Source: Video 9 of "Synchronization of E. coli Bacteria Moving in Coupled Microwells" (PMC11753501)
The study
The authors trap single swimming E. coli cells in small circular cavities moulded in PDMS (a silicone), track their motion, and test whether joining neighbouring cavities by a narrow channel affects how the cells move.

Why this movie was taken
It films a pair of cells, one in each of two adjacent circular cavities (diameter 7 µm, nominal depth 2.5 µm) connected by a microchannel 0.5 µm wide and 0.5 µm long. The channel lets fluid pass but is meant to be too narrow for a bacterium. The strain is delta CheA, a smooth-swimming mutant. Transmitted light at 100×, without fluorescent markers (the paper says both phase contrast and bright-field). Single view, cavities side by side. Scale bar 2 µm. No clock; recordings were typically 2 min with a frame every 0.23 s, not confirmed for this file.

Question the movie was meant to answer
How does each cell move in its cavity over time, and is there any relation between the movements of the two cells?

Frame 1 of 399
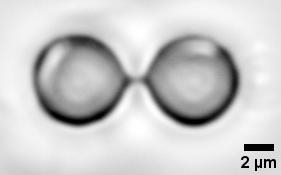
Each cavity holds one *E. coli* cell, a rod driven by several rotating helical flagella that are too thin to see here. In wild-type cells the kinase CheA phosphorylates CheY, and CheY-P switches flagellar motors from counterclockwise to clockwise rotation, which breaks up the bundle and makes the cell tumble. Without CheA the motors should stay counterclockwise, so the bundle keeps pushing and the cell runs without tumbling. A run cannot go far in a 7 µm chamber. In other confined settings, smooth swimmers meet a wall, align with it and follow it, and the counter-rotation of body and flagella near a floor or ceiling biases the turning direction.

Each swimmer also drags fluid around its chamber. The narrow channel should let flow and pressure pass but not the cells, so the experiment asks whether one cell's motion affects the other's, or whether the two circulate independently.

Both cells now lie against the side wall with their long axes roughly along it, as expected for wall-following swimmers. One sits on the far side of its cavity from the channel, the other about a quarter-turn from the channel mouth. The cell on the far side is the longer rod, roughly 3.5 µm against about 2.6 µm for its neighbour. A single frame cannot show whether they are swimming, or in which direction.

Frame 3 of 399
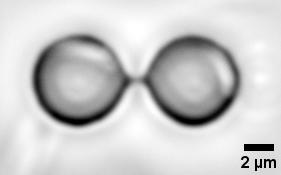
Both cells are swimming along their side walls, and both are circling clockwise as viewed. The cell that began on the far side of its cavity travels roughly 80° and is now heading toward the channel mouth. Its neighbour advances roughly 60° and reaches the side farthest from the channel. Each body stays almost tangent to the wall with no reorientation, consistent with flagellar bundles that keep pushing because the motors do not reverse.

If frames are 0.23 s apart, this is about 6 µm/s, slow against the 20 µm/s or so typical of free *E. coli*, probably because nearby walls add drag.

Turning the same way makes the cells' wall-side motions oppose each other at the channel, unlike meshed gears, which counter-rotate. The shared direction does not need the channel: in the authors' movie of two unconnected cavities both cells also circle clockwise, and non-tumbling *E. coli* are known to circle clockwise beside a solid surface (PMC4438609). Both cells therefore probably favour the same floor or ceiling. Their angular separation changes only modestly, and two short steps cannot show coupling.

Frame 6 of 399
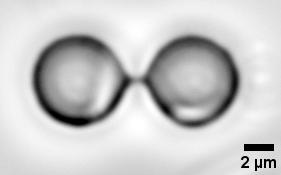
Both cells keep running clockwise along their side walls, with no reversal or stop, as expected if the motors without CheA never switch and each flagellar bundle stays intact. The outer cell's neighbour, now the cell by the channel, sweeps past the mouth without entering. Its body bridges the opening, so a 0.5 µm gap appears to hold back a cell while leaving fluid continuous.

That cell moves unevenly: roughly 50° in the first step, only about 15° as it crosses the mouth, then about 30°. The cell in the other chamber, moving from the side farthest from the channel, holds about 35-37° per step, still near 6 µm/s if frames are 0.23 s apart. The slowing is probably local: the wall turns into the channel there, so the cell loses a smooth curve to follow. Flow from its neighbour is another possibility.

The angle between them widens from about 60° to 75-80° after a brief narrowing. The shared turning direction persists, but their phase is not tightly locked over this short interval.

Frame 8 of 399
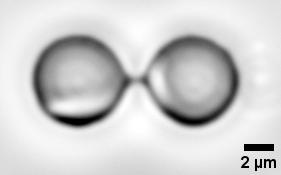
Both cells continue their clockwise runs without reversing, and they reach the channel in turn rather than together. The cell that crossed the mouth earlier moves about 35° and then 40° along the wall, to about a quarter-turn beyond the channel. This recovery fits a local slowing at the opening, where the smooth wall is interrupted. The other cell covers about 40° per step, roughly 6-7 µm/s if frames are 0.23 s apart, and now lies across its own side of the mouth, aligned with the opening rather than pointing into it. It has not slowed on approach.

The longer rod now lies as a chord across the curve, while its shorter neighbour fits the wall more closely; the longer body probably meets more drag.

Their angular separation is about 70-85°, little changed from the previous frames. They still share a turning direction, but a stretch this short cannot show whether their phases are locked.

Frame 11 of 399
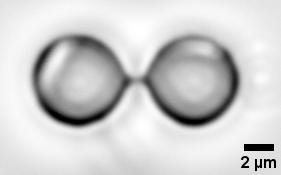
Both smooth swimmers keep running clockwise along their walls without reversing, and each has now made about one circuit since the start, or roughly 2.3 s if frames are 0.23 s apart. The longer cell covers about 30-45° per step through the side farthest from the channel. Its shorter neighbour leaves its mouth without entering, so the opening holds back a second cell, and eases from about 40-45° to 33-36° per step.

That slightly reduced pace persists beyond the mouth, so a broken wall surface alone may not explain it. A shift in the cell's height or wall contact, or in bundle thrust, is possible, as is flow through the channel. The longer cell is at least as fast here, so extra length and drag do not obviously slow it; it may carry more flagella.

Their angular separation falls by only about 10-15°, to roughly 60-70°. Shared direction with a fluctuating gap fits either independent circling or loose coupling.

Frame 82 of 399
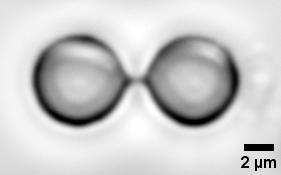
The two swimmers slip apart and then come back together during the 16 s since the last view (if frames are 0.23 s apart). Both still run clockwise along their walls without reversing. The shorter cell's lead, averaged over a circuit, grows to about 110-120° near frame 52, about a third of a circuit, then shrinks to about 25-30° by frame 80. Neither cell stops or turns, so the gap changes through small differences in pace over a few circuits. Such a slip and recovery fits loose coupling through the channel, but two similar swimmers with fluctuating speed could do the same.

Both now take about 10 frames per circuit, roughly 2.3 s, so neither is consistently faster.

In this circuit each cell slows at its own mouth, to about 15-25° in one frame against roughly 35-50° elsewhere. This supports the broken wall as a local cause, though channel flow could contribute. The mouths face each other, so the cells pass them at different times: the shorter cell's lead widens to about 60° while the longer is delayed, then closes to about 10° as its own turn comes.

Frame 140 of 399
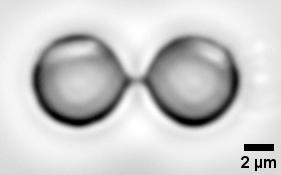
The two smooth swimmers stay nearly in step for about five circuits, from about frame 80 to frame 132, with the shorter cell leading by a steady 20-30° on average. This is the longest stable phase relation so far, and is what loose coupling would give, though well-matched independent swimmers could also hold it for a while. Both still circle clockwise without reversing.

The relation then loosens. Over the latest circuit the shorter cell takes about 9 frames and the longer about 10, and the lead grows from about 10° to 40-45°. The shorter cell still slows at its mouth, to about 25-30° per frame. The longer cell's slowing there is milder, also near 30°.

A second rod overlaps the shorter cell's cavity for about five frames (129-133), swinging clockwise past the mouth and along the wall before it is lost. It is probably a free swimmer passing at another height, since a faint body approaches the cavity from outside just before. The lead starts to grow as it passes, so its flow could have disturbed the phase, but the timing alone cannot establish that.

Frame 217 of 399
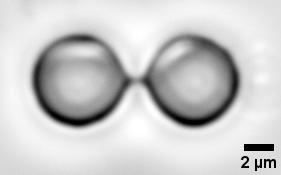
The phase relation changes sign. Over the nearly 18 s since the last view (at 0.23 s per frame) the shorter cell first holds a lead of about 50-75° until about frame 182, then loses it within two circuits, and it is now about 40° behind. Both smooth swimmers still run clockwise along their walls with no reversal, so wall-following and the shared direction persist. An extra rod, probably a free swimmer at another height, overlaps the shorter cell's cavity around frames 176-180, just before the lead collapses; it may have disturbed the flow, but one coincidence is weak evidence.

In the latest circuit the longer cell needs 10 frames at a fairly even 30-40° per frame, with little extra delay at its mouth. The shorter cell matches it around the far half, where the two run almost in step, then drops to about 20-25° per frame approaching its own mouth and covers only about 320° in the same time. Most of this slip therefore arises near the opening, probably from lost wall guidance, though channel flow or a change in height is possible.

The cell that gained before now loses ground, so neither is consistently faster. This argues against rigid phase locking, but loose coupling around synchrony and independent, fluctuating circling both remain possible.

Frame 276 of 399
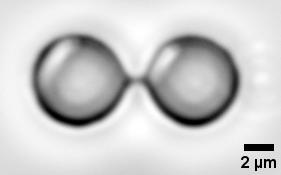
Both smooth swimmers have settled into near-synchrony. The shorter cell makes up its lag of about 25-40° by about frame 232, and the two then stay level on average, within about 10°, for the four to five circuits up to now. Both still run clockwise along their walls without reversing, and both take about 10 frames per circuit. This is the closest phase match so far. A return to synchrony after slips of either sign fits loose coupling through the channel better than rigid locking, but similar independent swimmers could also realign by chance.

Small slips cancel within the latest circuit. The shorter cell trails by up to about 15° while the longer passes its mouth, leads by about 10° a little later, and ends nearly level.

A sharp extra rod enters the longer cell's cavity at frame 262, pivots until one end lies at the channel mouth, and fades after about seven frames without visibly passing through the channel. It is probably a swimmer at another height. Neither resident turns or stalls, so this pass leaves their phase little changed, weakening the idea that such passes disturb it.

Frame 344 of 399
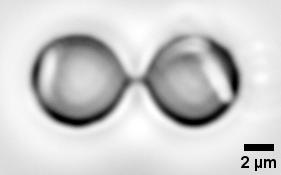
A longer rod, about 4 µm, has joined the shorter cell's cavity and stayed. It appears at about frame 313, follows the side wall clockwise, and by now has gone right round once in about 29 frames, a third of the resident's rate. It rests for about five frames near frame 328 with one pole in the channel mouth, does not go through, and then swings on. A path that keeps to the side wall, and a pole held up at the mouth, suggest a third swimmer inside the chamber rather than one passing above. The resident laps it repeatedly, overlapping it without stopping or turning, so the two probably slide past each other at different heights within the chamber.

Both residents still circle clockwise in about 10 frames. Near-synchrony lasted until about frame 290, then the shorter cell moved ahead, leading by about 35° by frame 312 and by 55-70° now. The lead was already growing before the extra rod arrived, so its flow did not start the drift, though it may add to it. Matched periods with a shifted phase again argue against rigid locking, not against loose coupling.

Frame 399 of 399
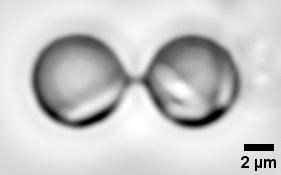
The longer cell still runs clockwise along its wall after about 13 s (at 0.23 s per frame), completing a circuit in about 9-10 frames. It slows to about 20-25° per frame approaching its mouth, then clears it at about 50°. The shorter resident also keeps running clockwise while it can be followed: its lead, mostly 40-60° through this stretch, shrinks from about 65° to 20-25° around the last mouth passage, so phase still wanders without rigid locking.

Its chamber is crowded. The long intruder is still there, and has circled clockwise about twice more at roughly a third of the resident's rate, now and then cutting across the interior. In the last four frames a third rod appears, and the bodies cross and overlap, so identities become uncertain. Just before this, a rod crosses the longer cell's cavity to the mouth and vanishes; it could be the same cell, passing above or below the structure rather than through the 0.5 µm channel.

Over the whole movie both residents make about 40.5 circuits, and neither ever gains a full turn on the other. In the authors' unconnected pair the cells make about 28 and 16 turns and drift steadily apart, and both are clockwise there too, so the matched pace, not the shared direction, is what points to coupling. One pair still cannot exclude two equally fast independent swimmers, and this last stretch is poor evidence because the extra swimmers also stir fluid.

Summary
A ΔcheA *E. coli* cell makes no CheY-P through CheA, so its motors should keep turning one way and its flagellar bundle should keep pushing. In a cavity of nominal 7 µm diameter, that thrust becomes wall-following. Both cells circle clockwise with no reversal or tumble, at about 6 µm/s and 10 frames (2.3 s) per circuit, across about 92 s (if frames are 0.23 s apart). They make 31.7 and 31.6 circuits up to frame 312, and about 40.5 each by the end, although extra rods make the shorter cell harder to follow after frame 313.

Each cell passes its own channel mouth, where the smooth wall is interrupted, without entering. The shorter cell's lead, averaged over a circuit, wanders within limits: about 40-70° at first, a slip to about 115° near frame 52 (12 s), a steady 20-30° over frames 80-132, 50-75° until frame 182, about 25° behind near frame 218 (50 s), level over frames 232-290, and 35° ahead by frame 312. A long intruder then joins its chamber, and the lead is about 40-70° for most of the rest.

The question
The movie answers the first half clearly: each cell runs steadily clockwise along its side wall. It answers the second half partly. The cells match pace to within about 0.3% over more than 30 circuits and stay within about a third of a circuit of each other, with two long stretches of nearly fixed phase, so they behave as a loosely synchronized pair that slips and returns. The other movies support a role for the channel. In two unconnected cavities the cells make about 28 and 16 turns and every phase difference occurs equally often. In a connected pair of larger cavities the phase slips by whole turns but lingers near in-phase. The shared direction is not evidence, since both unconnected cells also circle clockwise, as non-tumbling *E. coli* do beside a solid surface (PMC4438609). In this movie alone the wandering of the lead is no smaller than a random walk between two equally fast swimmers would give, so the link to the channel rests on the comparison, with one pair of each kind.

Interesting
1. The cells slow at the mouth by a variable amount. On average the longer cell loses about a fifth of its pace there, and the shorter cell's slowing is weaker and less certain, though single passes can be much slower (near frames 5, 79 and 214). Lost wall guidance is probable, and flow from the neighbour could add to it. Blind notches, or a channel leading to an empty cavity, would test this.

2. Cells of different length (about 3.6 µm against 2.6 µm) circle at the same period. Thrust may rise with length and offset drag, the chamber may set the pace, or coupling may match them. The unconnected pair, whose speeds differ almost twofold, makes a pace set by the chamber alone less likely, although those cavities are larger. Many single, unconnected cells of measured length would help.

3. A long rod enters the shorter cell's cavity at about frame 313 and stays to the end, circling clockwise at about a third of the resident's rate. Near frame 328 it rests with a pole in the channel mouth without going through, so it is probably inside the chamber. It may be a slow swimmer at another height, perhaps carried by the resident's flow. Focal stacks with two differently labelled strains, plus a non-flagellated tracer cell, would tell.

